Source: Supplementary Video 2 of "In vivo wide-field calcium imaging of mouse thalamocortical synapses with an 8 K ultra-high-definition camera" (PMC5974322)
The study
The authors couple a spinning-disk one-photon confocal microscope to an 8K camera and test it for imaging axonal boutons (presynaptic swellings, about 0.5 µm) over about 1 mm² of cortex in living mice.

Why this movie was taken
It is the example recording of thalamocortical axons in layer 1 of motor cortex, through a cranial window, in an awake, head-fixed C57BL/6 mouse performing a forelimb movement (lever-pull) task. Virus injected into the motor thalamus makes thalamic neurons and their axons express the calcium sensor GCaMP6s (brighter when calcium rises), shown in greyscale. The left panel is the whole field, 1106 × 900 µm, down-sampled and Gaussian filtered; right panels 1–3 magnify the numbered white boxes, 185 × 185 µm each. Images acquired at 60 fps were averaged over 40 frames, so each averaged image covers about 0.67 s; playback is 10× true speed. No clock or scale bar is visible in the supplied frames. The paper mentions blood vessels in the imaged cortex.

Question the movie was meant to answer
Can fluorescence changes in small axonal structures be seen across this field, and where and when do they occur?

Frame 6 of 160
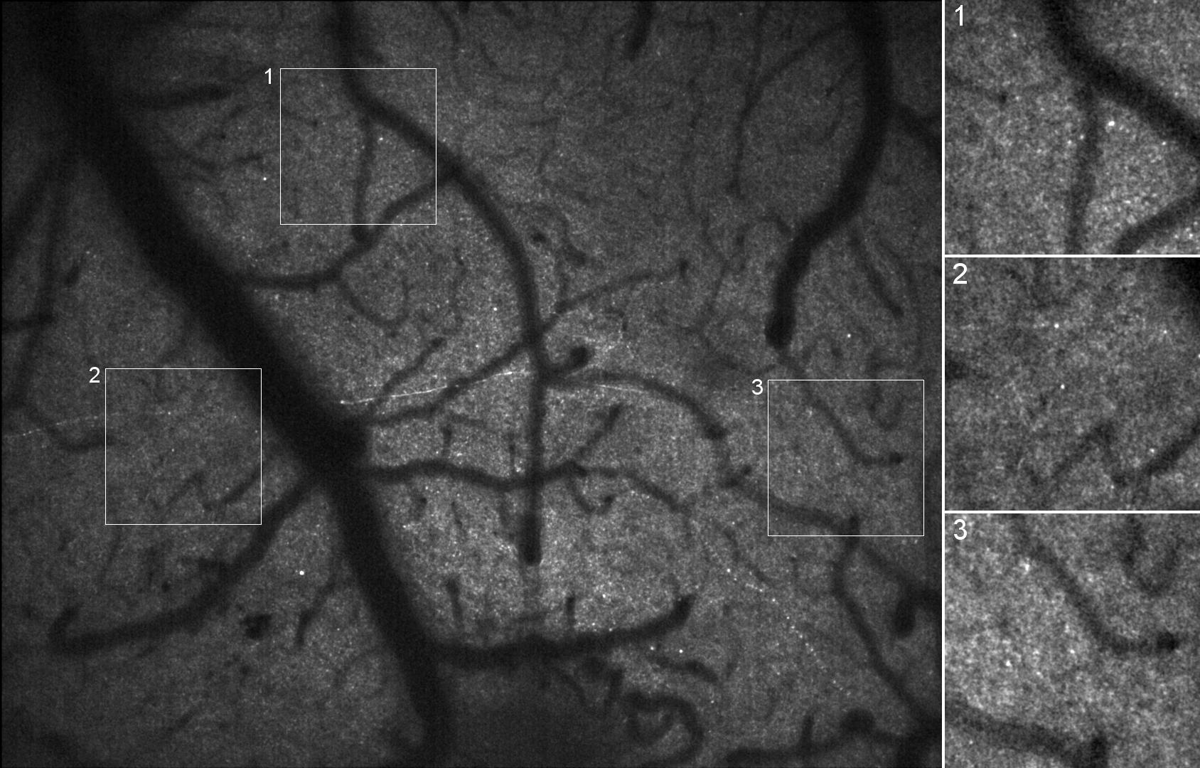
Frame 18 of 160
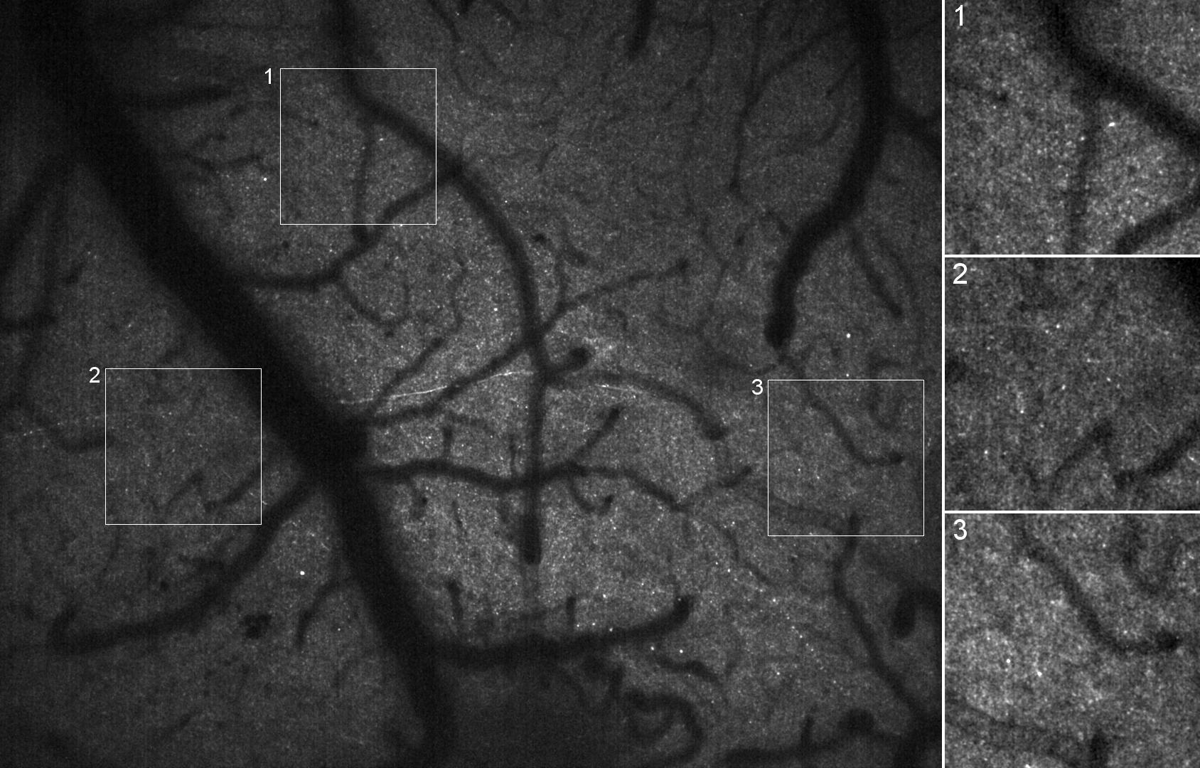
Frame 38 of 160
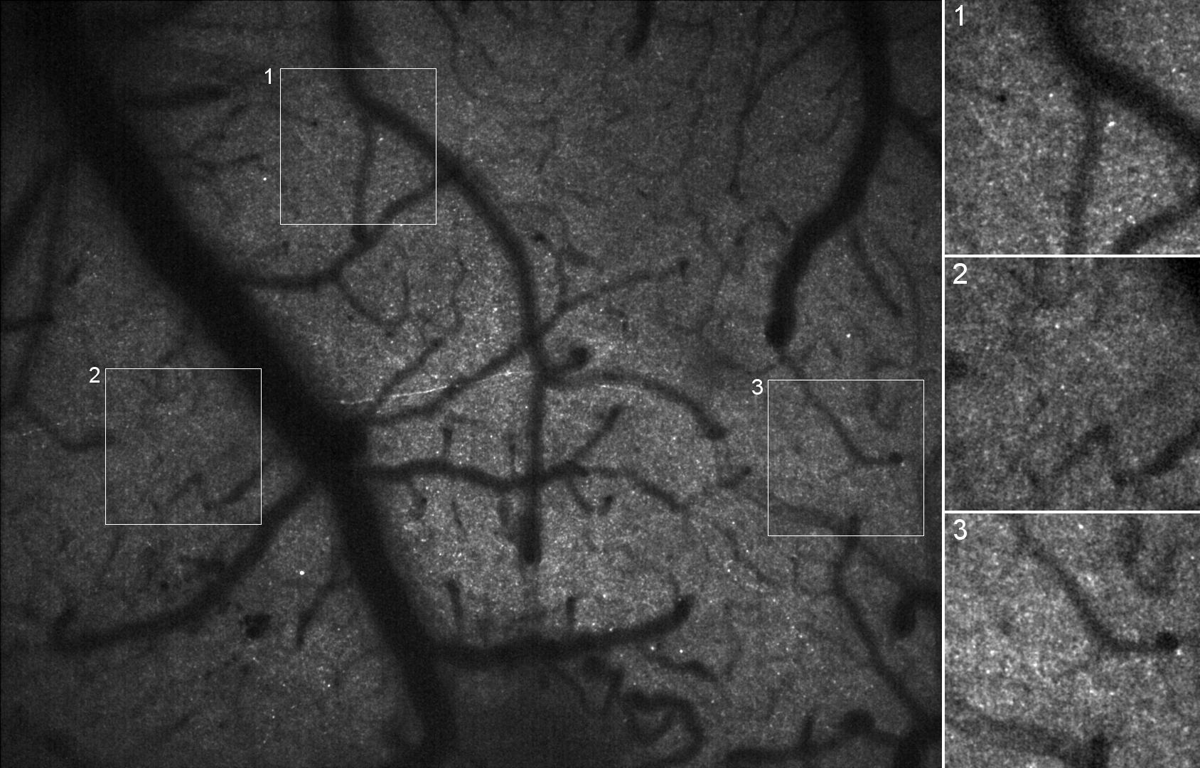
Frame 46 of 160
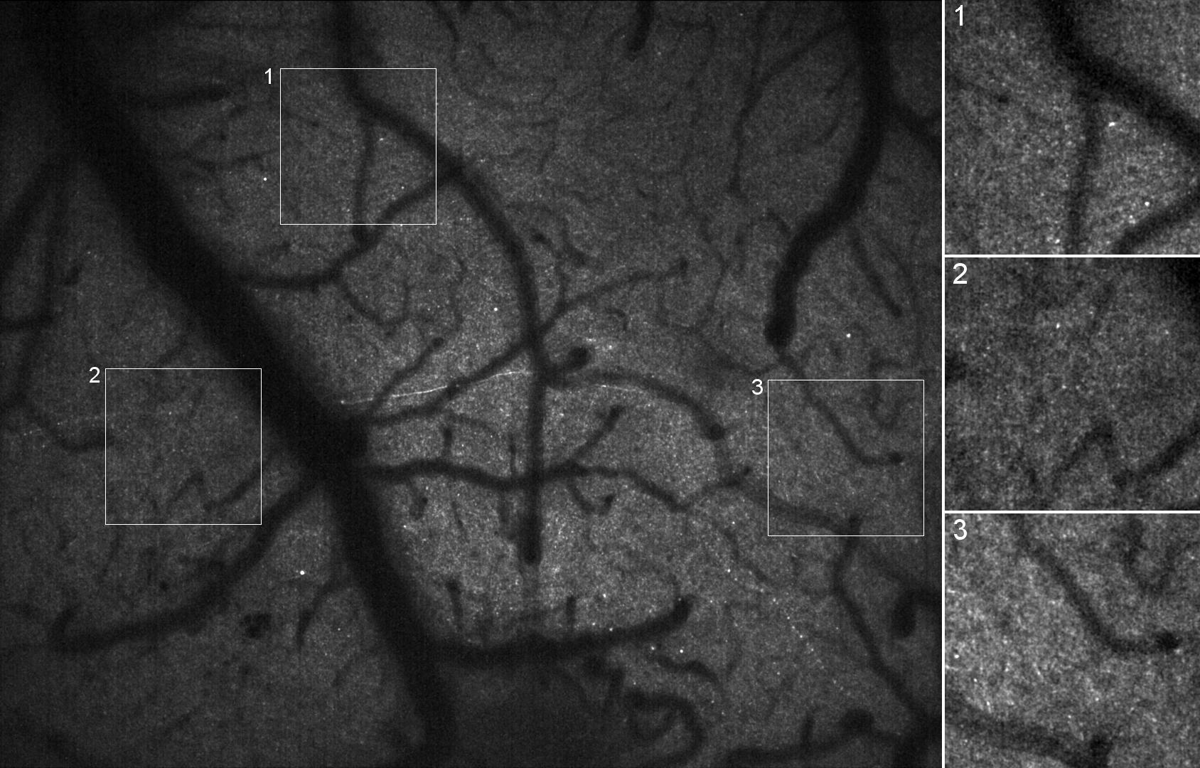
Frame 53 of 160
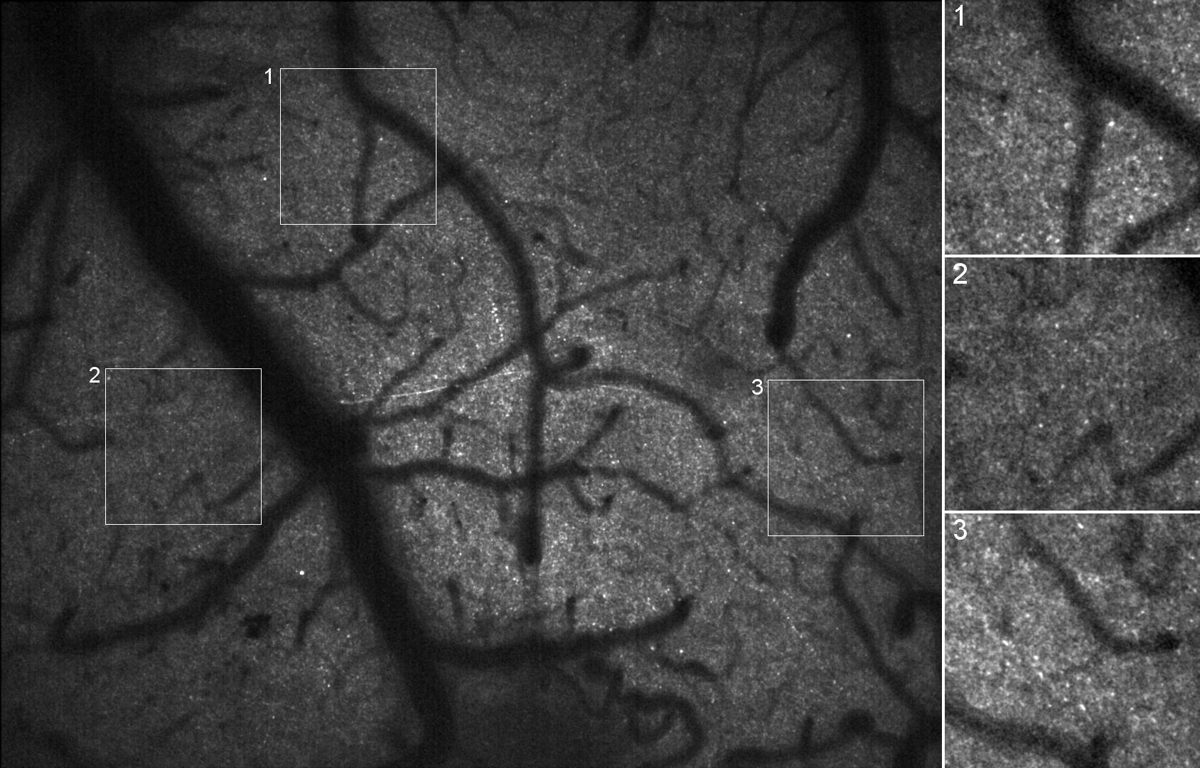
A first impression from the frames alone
At least two partly different sets of axons take part in volleys of similar appearance. Seen: volleys at frames 13, 52-53, 61-62 and 116-117 share the bead row, the bright streak beside the looped branch and much of their fine pattern of puncta. Volleys near 6, 37-38, 91 and 158 raise the haze everywhere and light other puncta without the bead row. The volley at 91 has roughly a 25% haze rise, so a simple size threshold explains the difference poorly. Established knowledge: motor thalamus contains neurons with different inputs and movement tuning. Inference: separate groups of thalamocortical axons may carry different movements or task events into the same layer 1 territory. A stereotyped displacement specific to one movement could bring the same boutons into focus each time.

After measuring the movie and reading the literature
One thalamic axon arbor joins only some volleys
The bead row that lights in only four of eight large field-wide brightenings belongs to a set of 71 co-active spots forming beaded lines across about 1 mm, most likely one thalamic axon tree, while no opposite set was found; the source paper already maps two other such trees in this field.

The layer 1 field brightens in repeated volleys while the mouse is in a lever-pull task. The first reader saw a row of beads light in the volleys at frames 13, 52, 61 and 116 but not at 6, 37, 91 and 158, and proposed two sets of axons.

The test that would explain this, alignment to lever, lick or reward, cannot be run: the movie has no behaviour. Depth motion is also untested. What follows concerns who lights up, not why.

The bead row's selectivity is real. Of 71 spots most correlated with it, 66 to 71 respond in each of the four volleys and 0 to 11 in each of the others. Overall brightness does not predict this: volley 91 is brighter than 52 but recruits these spots far less. Lateral motion is at most 0.25 pixel, and vessel edges do not separate the groups.

These spots form beaded lines, with the bead row among apparent branches, and reach 1,023 um apart. The pattern learned in the first half of the movie reappears in the second. One arbor, or a few coupled axons, is the simplest reading; no tracing proves a single neuron.

The second, opposite set was not found. One spot follows the reverse rule strictly, five loosely, although weaker preferences for the other volleys exist. The streak near the loop responds in both kinds of volley. Across 5,157 spots the proposed grouping is best of 35, but removing 71 spots, or everything near the traced lines, cuts its advantage by about two thirds; random removal or removal of another arbor changes nothing. A small advantage remains (rank 2 or 3). It may come from about 105 further spots off the lines, some of which share three of the four volleys and some of which also join 91 or 128. That looks like overlapping participation by different axons more than two classes. So the broad idea that different axons join different volleys holds; the two-class form is not supported.

The source paper already reports the underlying phenomenon. Figure 6 maps two arbors in this vessel field, each attributed to one thalamic neuron and nearly uncorrelated with the other. Two of my unsupervised groups match them by eye; this arbor is a third. What is left as new is its participation in 4 of 8 large volleys, seen in one mouse and one movie. The authors' lever and lick records would test whether those events share a movement or outcome.

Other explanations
1. Two broad axon populations for different movements (first reader). For: split is first of 35 with all spots and still 2-3 of 35 after spatial removal of the arbor (0.04). Against: two thirds of the effect comes from 71 of 5,157 spots; reverse set 1 (strict) or 5 (loose); off-line spots show mixed subsets. About 0.15.
2. Movement-specific displacement or depth change. For: depth untested; vessel edges change in every volley. Against: lateral residual at most 0.25 px; vessel pattern does not separate classes (0.018, rank 4); intermingled arbors keep other time courses; decay over about five frames (3.3 s) fits a calcium sensor. About 0.05.
3. Amplitude threshold. For: the largest volley, 116, gives the largest response. Against: 91 versus 52, and 128. About 0.03.
4. Display, compression or noise. Against: checks. About 0.02.
Several synchronous neurons instead of one is part of the best explanation and not excluded.

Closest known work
Nearest, opened: PMC5974322, the source. Same: putative single-neuron arbors about 1 mm wide with nearly uncorrelated activity in this field. New here: a third, unplotted arbor and its count of participation in shared volleys (4 of 8).
PMC8572142, opened: visual thalamocortical boutons grouped by correlation into axons, with distinct response types and reconstructed arbors. Differs: visual cortex and stimuli.
PMC12488484, opened: striatal axon boutons selective for rewarded or unrewarded lever movements; thalamostriatal axons uniform along an axon and active almost only in rewarded trials. Differs: target and nuclei; only a lead to meaning.
PMC5614559, not opened, abstract seen: individual auditory thalamic axons locally heterogeneous. PMC3664775, not opened, abstract opening seen: L1-preferring motor thalamic axons.
Searches of titles and abstracts gave no paper sorting layer 1 motor-thalamic arbors by volley.

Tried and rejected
My earlier statement that removing the arbor abolishes the class structure was too strong: the cut used correlation and was partly circular. Spatial removal leaves 0.04, rank 2-3. All 30 strict-rule spots have r above 0.56 to the arbor and 27 are in the core, so they are not independent support.
Also rejected: baselines just before each volley (volley 13 rides on the tail of 6); an arbor template from all spots in the bead-row box (empty; redone); principal components as class evidence. Without volley 13 and the correlated spots, {52,61,116} ranks 4 of 35 (0.032). With correlated spots removed, {6,13,37,158} ranks highest (0.070), so another weak grouping is as good. No reproducible negative-signed arbor appeared: 1,287 positive against 192 negative pixels shared across halves.

